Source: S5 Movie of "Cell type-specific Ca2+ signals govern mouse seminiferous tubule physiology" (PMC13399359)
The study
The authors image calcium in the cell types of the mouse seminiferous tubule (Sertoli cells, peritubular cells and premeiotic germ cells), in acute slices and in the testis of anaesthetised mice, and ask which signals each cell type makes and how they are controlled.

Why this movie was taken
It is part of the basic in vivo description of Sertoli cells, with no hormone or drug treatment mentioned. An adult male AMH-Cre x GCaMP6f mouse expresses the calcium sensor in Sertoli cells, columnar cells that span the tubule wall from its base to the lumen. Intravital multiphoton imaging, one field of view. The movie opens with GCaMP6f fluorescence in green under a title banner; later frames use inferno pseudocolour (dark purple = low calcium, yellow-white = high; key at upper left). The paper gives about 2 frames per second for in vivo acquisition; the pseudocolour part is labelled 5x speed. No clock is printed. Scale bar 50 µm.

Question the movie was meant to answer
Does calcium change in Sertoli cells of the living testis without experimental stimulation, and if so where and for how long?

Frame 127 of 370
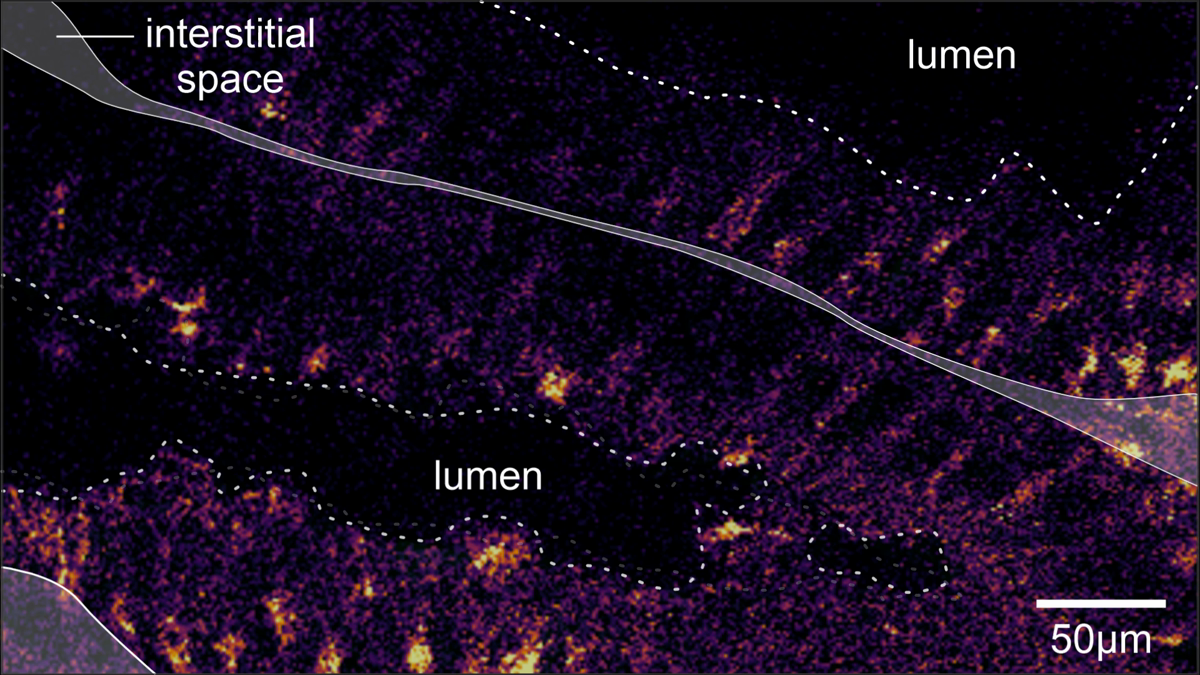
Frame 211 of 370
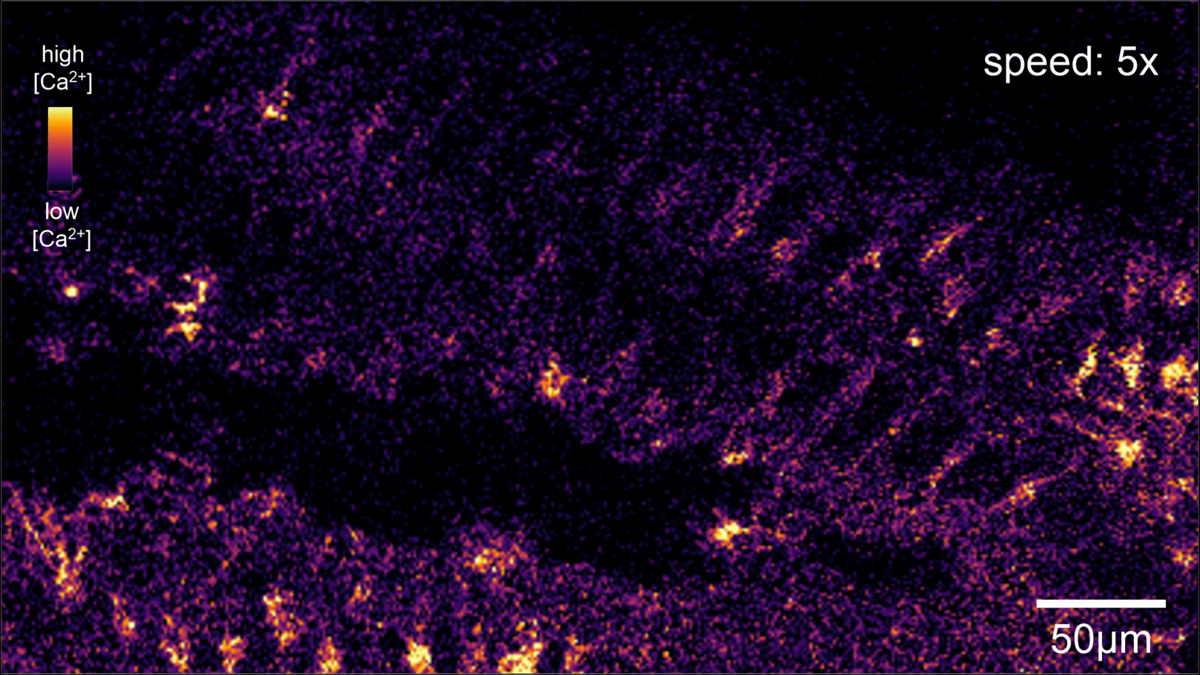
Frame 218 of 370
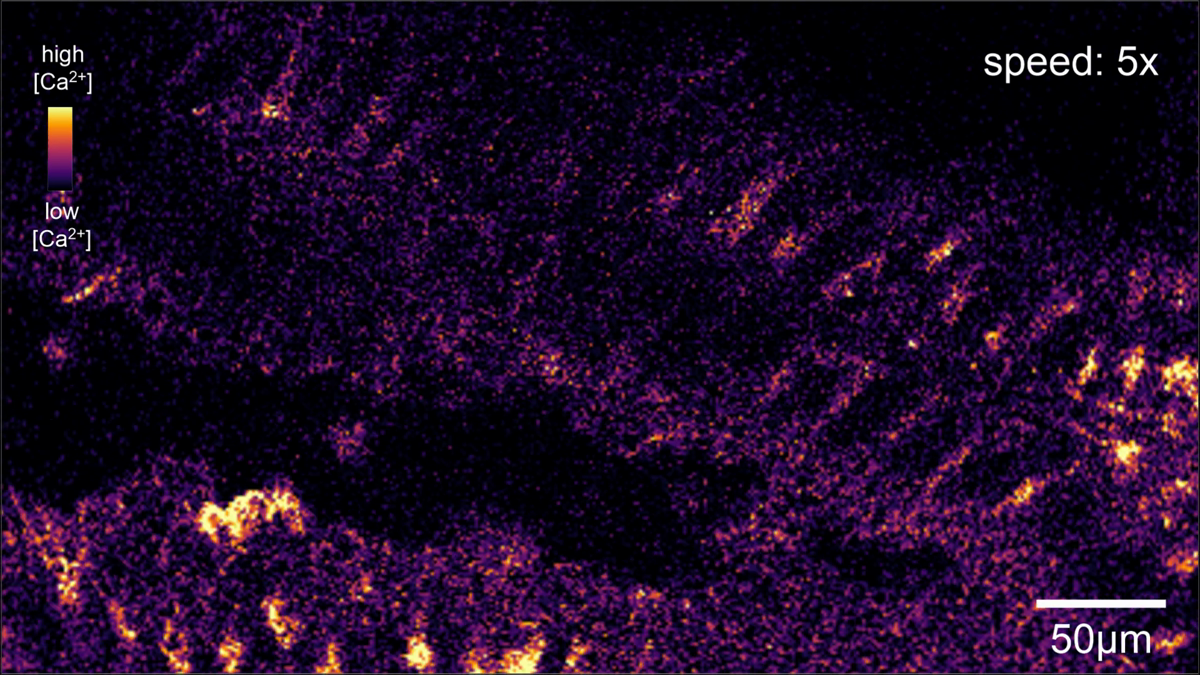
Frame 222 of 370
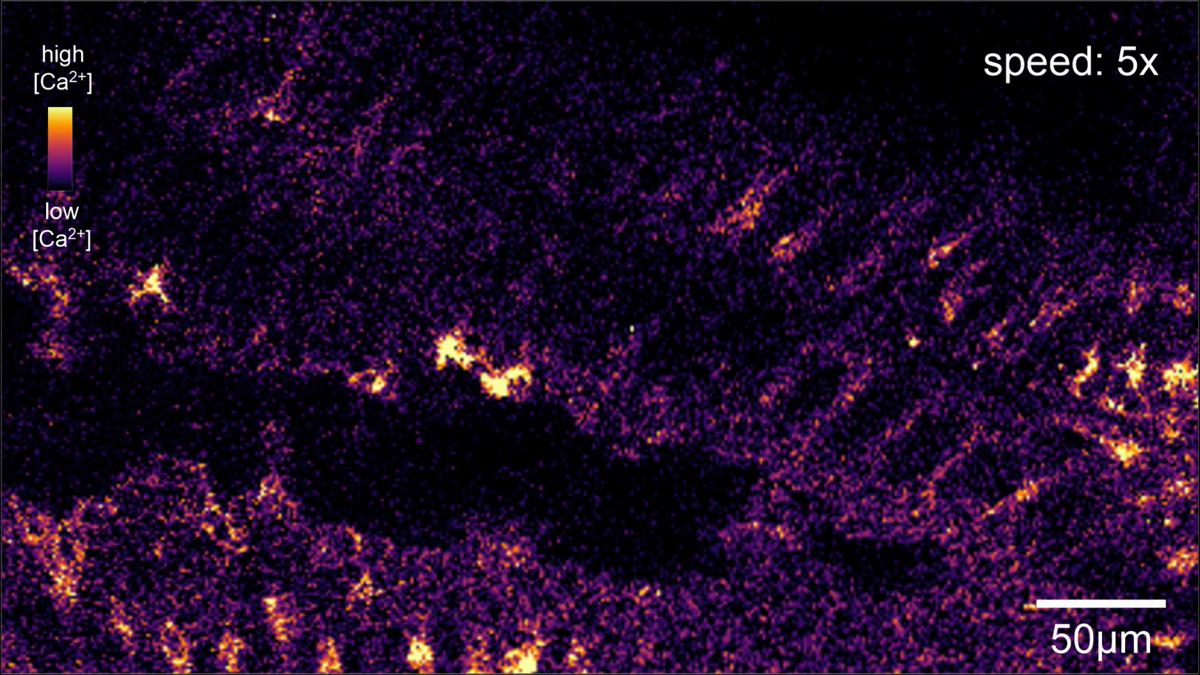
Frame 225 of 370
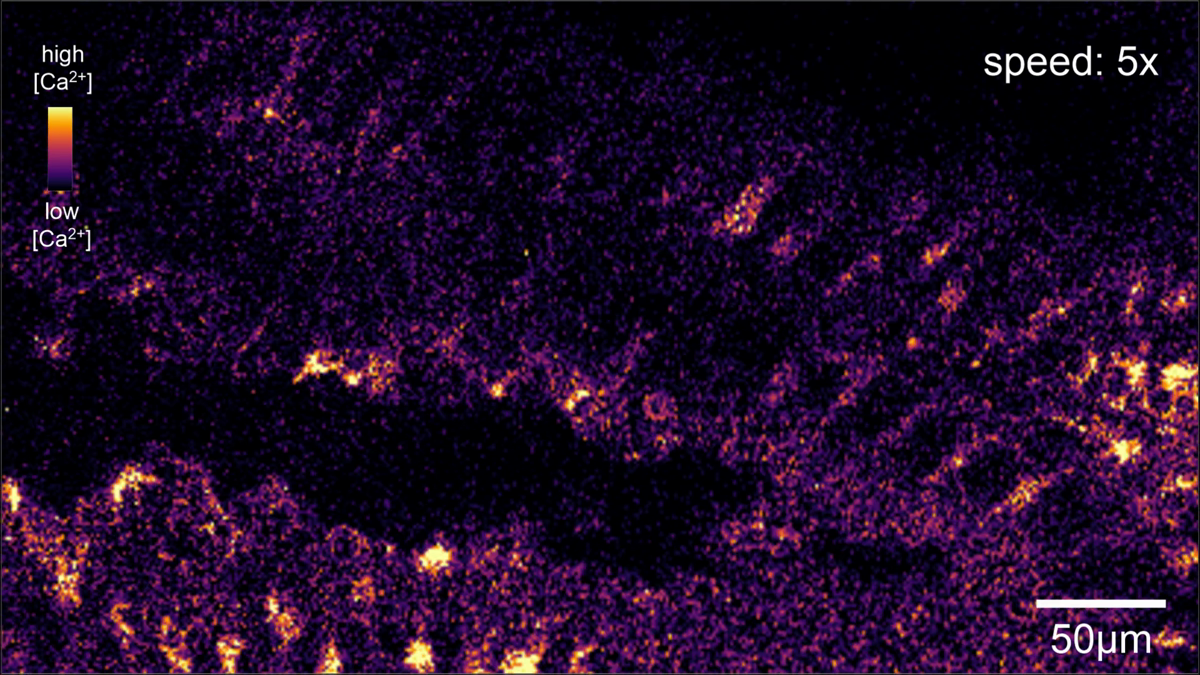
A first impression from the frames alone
One Sertoli compartment relights in nearly the same zigzag shape. The held opening image of the recording (127) shows a branched patch here. A similar zigzag column is lit at 211, at 242 and again at 341, about 15 s and then 50 s apart at the assumed 2 frames/s. The folds look alike each time, as if calcium repeatedly fills one fixed cytoplasmic sheet between the same germ cells. At 296 and 304 only small parts of the neighbourhood light (a spot, a three-armed corner). The inference is a stable excitable unit that can fire wholly or partly, which goes beyond two events merely falling close together. It would place the signalling machinery at a particular Sertoli-germ cell contact.

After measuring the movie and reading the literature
One lit zigzag is built of separate parts
In a living mouse testis one zigzag of Sertoli-cell cytoplasm lit with calcium in the same shape three times in about 80 seconds, but only 2 of 9 events at that spot lit all of it, and its upper and lower parts often lit without each other.

Sertoli cells wrap developing sperm in thin sheets of cytoplasm. The first reader saw one branched sheet at the lumen edge light up repeatedly in nearly the same zigzag and proposed a stable excitable unit at one germ-cell contact. What cannot be tested comes first: there is no germ-cell label, no single-cell label and only one optical plane, so neither the contact nor the number of cells is known.

The relighting is real. The recording moves only from frame 211, the earlier coloured frames being its held first image, so there are three zigzags: 211, 242 and 341. All three pairs match at 0.76-0.80; none of 282 comparisons with other events reaches this, although the best (0.75) comes close, and the resting site gives 0.02. Repeated frames and focus shift do not explain it.

The zigzag is not all-or-nothing. The site fired nine times. Upper arm, middle node and luminal crescent lit together in 2 of 9 events, upper and middle in 1, middle and crescent in 3, and the upper arm alone in 3. Separated cores give the same groups; raising the threshold loses one event and lowering it adds two weak ones. The upper arm fired without the crescent in 4 of 6 events and the crescent without the upper arm in 3 of 5.

How the parts relate is less certain. The crescent preceded the middle in 4 of 5 shared events. In the fifth the order reversed, by less than one frame. Middle and crescent are coupled beyond chance (5 of 6, p=0.012-0.038), but middle and upper arm are not reliably so (3 of 6, p=0.05-0.19), and the middle's shape is not distinctive. It may be two overlapping processes, or crescent and middle may be one domain and the upper arm another cell.

The plain explanation, about 75% likely, is that processes keep their shape for 80 seconds and calcium events starting in different places fill different amounts. Fixed outlines are common here: 123 same-site pairs match at median 0.78 against 0.55 for neighbours. In movie S7 one process repeats in 10 of 10 pairs, but a broad sheet does not repeat reliably. A fixed shape therefore does not by itself point to a special contact.

The paper shows repeated adluminal spikes and intracellular waves (Figs 3, 6, 7); none of Figs 3-8, S2-S4 or S1 Table compares event shapes or parts. Recurrent subcellular sites are known in fly astrocytes (PMC7721441) and separable compartments in Mueller glia (PMC8806189). What remains is a single-site Sertoli example of a known kind.

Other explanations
(1) Two neighbouring Sertoli cells (U in one, L+M in the other) overlapping in the optical plane. About 40%, counted inside the 75%. For: U fires without L in 4/6; M-U coupling weak. Against: nothing decisive.

(2) One excitable unit that fires wholly or partly, at a specific germ-cell contact (the reader's version). About 15%. For: repeatable shape; partial events; whole events within about 1.5 s. Against: only 2 of 9 whole; both ends can fire without the other; fixed footprints are common, so they do not mark one special contact. No contact is visible or labelled.

(3) Movement bringing a bright process into focus. Under 5%: large local rises, quiet surround, sequential spread. For it: slow drift of a few px exists.

(4) Chance resemblance. Under 5%: 0 of 282 unrelated comparisons reach the lowest zigzag pair, though the margin is 0.01.

(5) Repeated video frames. Excluded for 211-370; true for 127 vs 211.

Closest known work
Nearest outside the source: PMC7721441 (opened, passages): Drosophila astrocyte microdomain transients 'frequently occurred at the same location', most foci 1-3 events in 6 min, no obvious synchrony between sites. Same: repeated subcellular sites. Different: another cell; no shape matching in the passages read.

PMC13399359 (opened; source): same cells, repeated adluminal spikes and intracellular waves; no footprint or part-by-part analysis in what I read.

PMC8806189 (opened, passages): Mueller glia stalks and lateral processes are separate calcium compartments, and processes can respond without the stalk. Different organ; many events driven by retinal waves.

PMC6726244, PMC8216559, PMC8533159: openings of abstracts only.

LEFT AS NEW: in one Sertoli site, a count of which parts of one repeating outline light in each of 9 events. Searches returned no Sertoli paper doing this; the search covers titles and abstracts only.

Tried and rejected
(a) 127 and 211 as two events: rejected, held frame.
(b) 304 as a partial firing of the zigzag: mostly rejected. The bright three-armed corner is the neighbouring star; the fainter glow below it is the tail of the 301-303 event.
(c) 60 px windows gave weak separation (U 0.35-0.85, M 0.14-0.85 same-site) because they mixed parts; tight boxes separate U, L and zigzag but still not M.
(d) M as a shared segment: M-U coupling fails at 2- and 3-frame windows.
(e) Wave reversal: 1 of 5, below the frame interval, kept only as a possibility.
(f) Focus shift, drift, splices: not supported.
(g) A neighbouring streak fires every 11.5-14 s and the star follows in 5 of 6 star events (p=0.019), but U following the streak (5 of 6, p=0.106) or the star (3 of 6, p=0.175) is not shown.
(h) My first S7 null included dark background; redone brightness-matched, where the sheet fails to repeat reliably.
Parts and tests were chosen after seeing the traces and are not corrected for multiple testing. The earlier draft gave 80% and 0.3; lowered.

